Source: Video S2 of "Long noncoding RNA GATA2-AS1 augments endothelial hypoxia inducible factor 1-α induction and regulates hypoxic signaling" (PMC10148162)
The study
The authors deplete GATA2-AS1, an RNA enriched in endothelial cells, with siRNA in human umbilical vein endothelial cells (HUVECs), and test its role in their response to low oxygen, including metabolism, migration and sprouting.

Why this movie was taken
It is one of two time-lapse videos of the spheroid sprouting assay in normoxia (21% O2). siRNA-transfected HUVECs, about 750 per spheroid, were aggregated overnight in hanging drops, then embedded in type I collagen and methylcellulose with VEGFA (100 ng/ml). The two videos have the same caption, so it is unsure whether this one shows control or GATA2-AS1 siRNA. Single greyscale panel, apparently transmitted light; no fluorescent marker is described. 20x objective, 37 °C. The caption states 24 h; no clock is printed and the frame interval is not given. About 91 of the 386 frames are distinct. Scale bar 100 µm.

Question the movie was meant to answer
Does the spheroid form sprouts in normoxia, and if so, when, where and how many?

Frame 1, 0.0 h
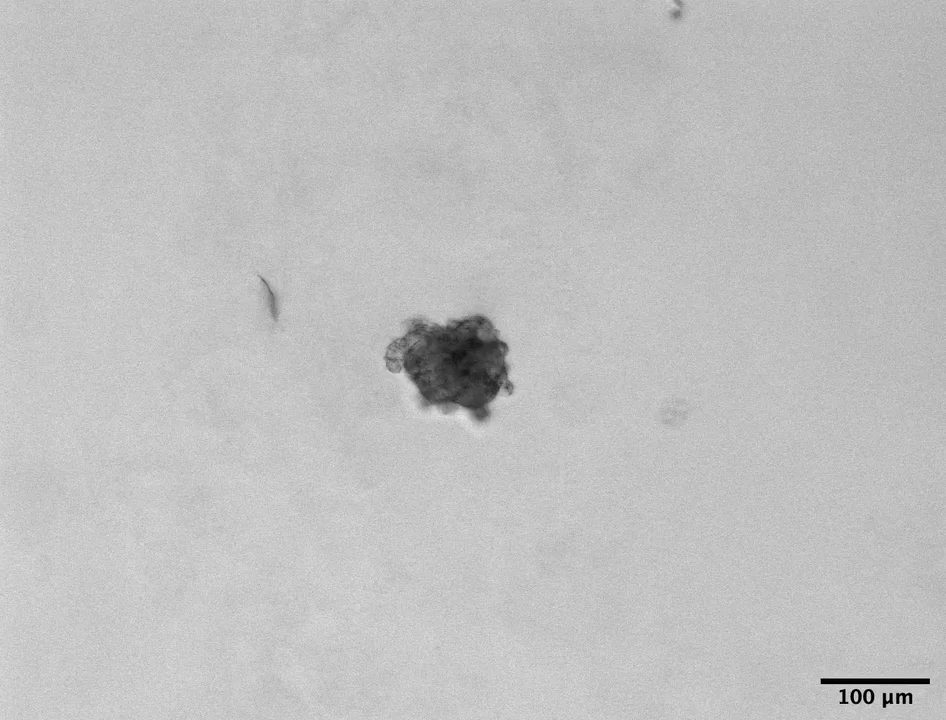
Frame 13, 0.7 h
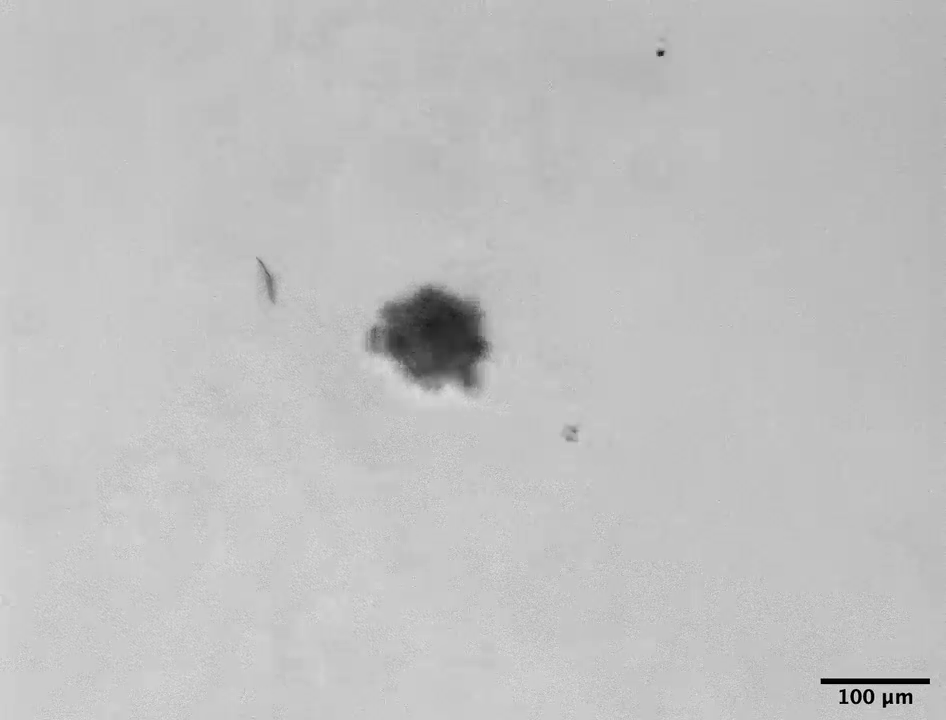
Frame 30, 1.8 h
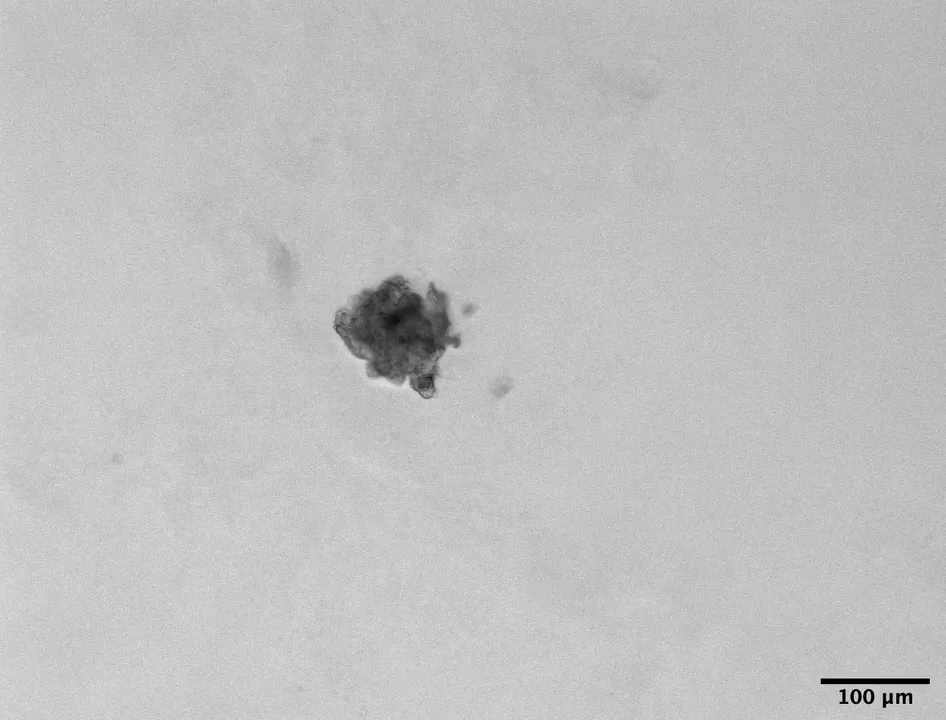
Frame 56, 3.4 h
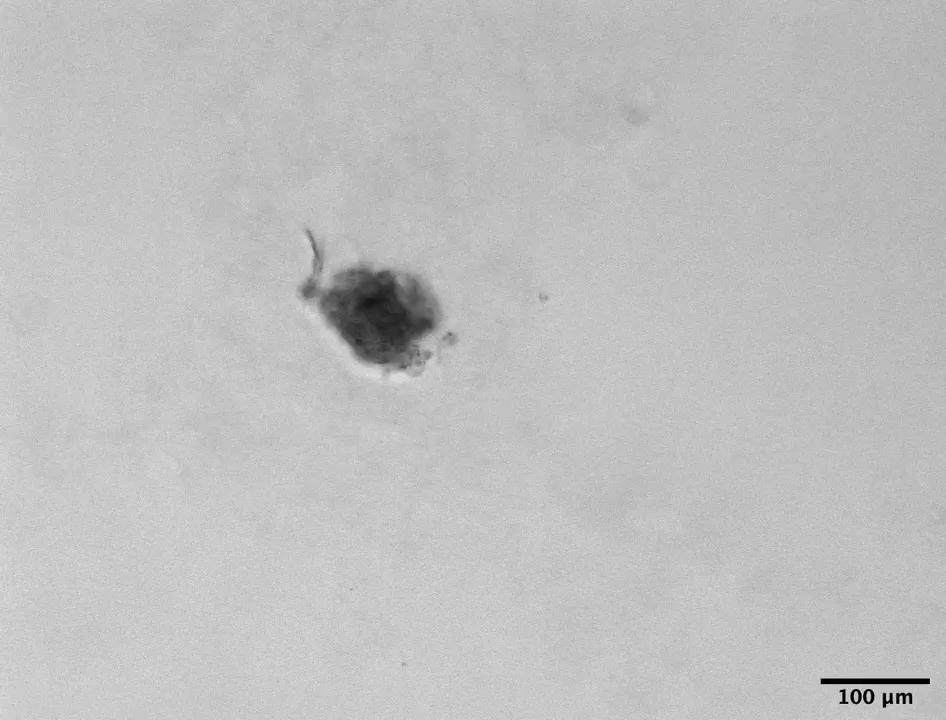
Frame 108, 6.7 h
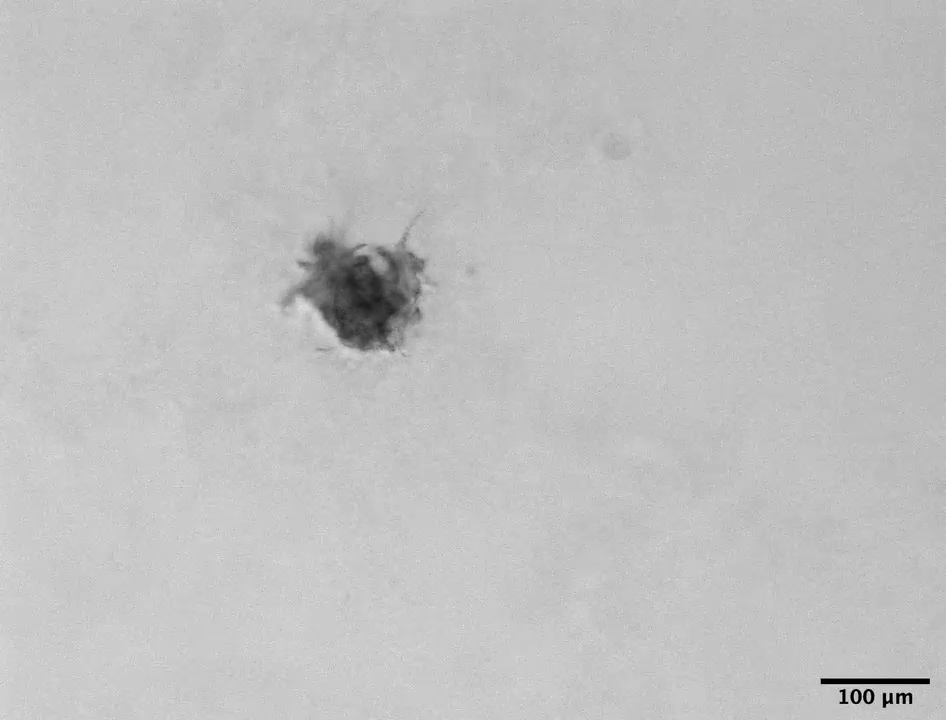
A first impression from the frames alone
Material in the gel approaches from several sides, beginning before any visible protrusion. Seen: the fibre and first fragment close in from opposite sides before about 4-5 h, when no convincing process exists, and distant bodies keep approaching for much of the movie. A uniform stage shift cannot bring opposite bodies closer. Known: rounded cell aggregates can contract collagen, and setting gels also flow or shrink. Inference: the aggregate may pull through short adhesions unseen in transmitted light before it sprouts, or the gel may settle around it. The size of the movement favours a large passive part, but the multi-sided pattern deserves measurement.

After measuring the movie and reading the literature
Collagen gel draws in around blood-vessel-cell clusters
In both of two videos of vessel-lining cell clusters in a collagen gel, the gel and debris for hundreds of micrometres around draw together, but without cell-free or drug-treated controls, and with focus lost early on, the videos cannot show that cells cause this or that it begins before they send out protrusions.

The first reader's observation is real. Five of six tracked bodies approach the S2 cluster; the sixth hugs the border. The gel's own texture also closes up: divergence is negative in 11 of 11 intervals in S2 and 11 of 11 in S1. On non-overlapping windows 86 of 88 tests are significant at 0.01; the two that are not are in S2's last interval. Synthetic drift and blur give nothing and a 1% shrink is recovered; static image pattern is present but does not produce the result.

The tests that would name a cause cannot be run: there is no fixed spheroid, bead, cell-free gel or inhibitor. A test that could be run, whether the flow is centred on the cells, came out mixed. In S2 the fitted centre is near the spheroid in only the last two of five windows and far away when contraction is strongest. In S1 it is near the clusters at 5-10 h but clearly off them at the end.

In favour of cells, inward speed hardly falls with distance from 1.6 h onward, in 8 of 8 windows the lowest-loss choice, resembling contractile spheroids in collagen. Resampling makes this a preference only. Both movies also slow two- to four-fold later, which cells or a settling gel could give. S2 peaks near 3 h; S1 has a plateau to about 10 h.

"From several sides" holds for 7 of 11 intervals in S2 and 8 of 11 in S1. It fails in S2 before frame 43, where the right side recedes relative to the moving spheroid. The early right fragment follows a curved path, which suggests settling or flow, yet the gel already closes up overall then, in both movies.

"Before any visible protrusion" cannot be decided. S2 is out of focus from frames 5 to 22. Protrusions are visible in S1 at 1.6-1.8 h. In S2 a flap is seen by frame 30, and a process meets the fibre at 3.2-3.7 h, earlier than the 4-5 h first stated.

The source paper's Fig. 7, spheroid passages and supplement say nothing of gel motion. The nearest opened paper shows glioblastoma spheroids drawing in collagen before migration. What remains new is two uncontrolled endothelial examples. A practical caution (inference): sprouts in such gels are measured in a moving frame.

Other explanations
Gel shrinkage, late setting or poroelastic compaction throughout: a similar early-high, late-low course in 2 of 2 movies, and centres off the cells, support it; the flat profile disfavours it moderately. About 0.3 as main cause.
Spheroid tension with solvent flow before migration: published for glioblastoma; not separable here; possible contributor, about 0.2.
Cell adhesions pulling before any protrusion (first reader): negative divergence before f26 in 2 of 2 movies permits it, but S2 is out of focus f5-22, and protrusions are visible in S1 at f26-30 (1.6-1.8 h). In S2 an angular flap is seen by f30 and a process meets the fibre at f52-60 (3.2-3.7 h). Untested; about 0.25.
Stage drift, magnification or focus alone: excluded as the whole cause. Shear between depths probably affects individual bodies.
Static image pattern: present, but does not make the divergence.

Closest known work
Nearest: PMC11069407 (opened, passages): glioblastoma spheroids in collagen; far-field matrix contracts toward spheroids before cells migrate. Same: early inward far-field motion. Differs: tumour cells, beads, drugs and a model.
PMC7192581 (opened, passages): tumour spheroids, brightfield image velocimetry, inward deformation over 24 h, slope from -2 to about -0.2. Same: method and slow decay. Differs: tumour cells, set gel, calibrated force.
PMC11711618 (opened, passages): endothelial spheroid sprouts in fibrin, ROCK inhibitor, 1-3 um displacements. Differs: fibrin, sprout-scale.
Abstracts only: PMC4773852, PMC4763258 and PMC6946139.
Left as new: two uncontrolled HUVEC examples in VEGFA collagen-methylcellulose, and their time course.

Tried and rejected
The automatic tracker failed on the right fragment (2 points) and the static ring; the fragment was re-seeded by hand. S1 cluster separation: segmentation merges them after f35. Depth convergence of fibre and spheroid: dropped because the focal plane moves. A shared peak at 2-5 h: dropped, S1 is a plateau. My first claim that all sides approach from 2 h: narrowed, since S2's right side does not until f43. A clean contrast between fragment and texture speed: weakened by static pattern. Early S2 as merely translation: dropped, since divergence stays negative (-0.012 to -0.013 per frame) without static windows. A spheroid-centred flow: not established.

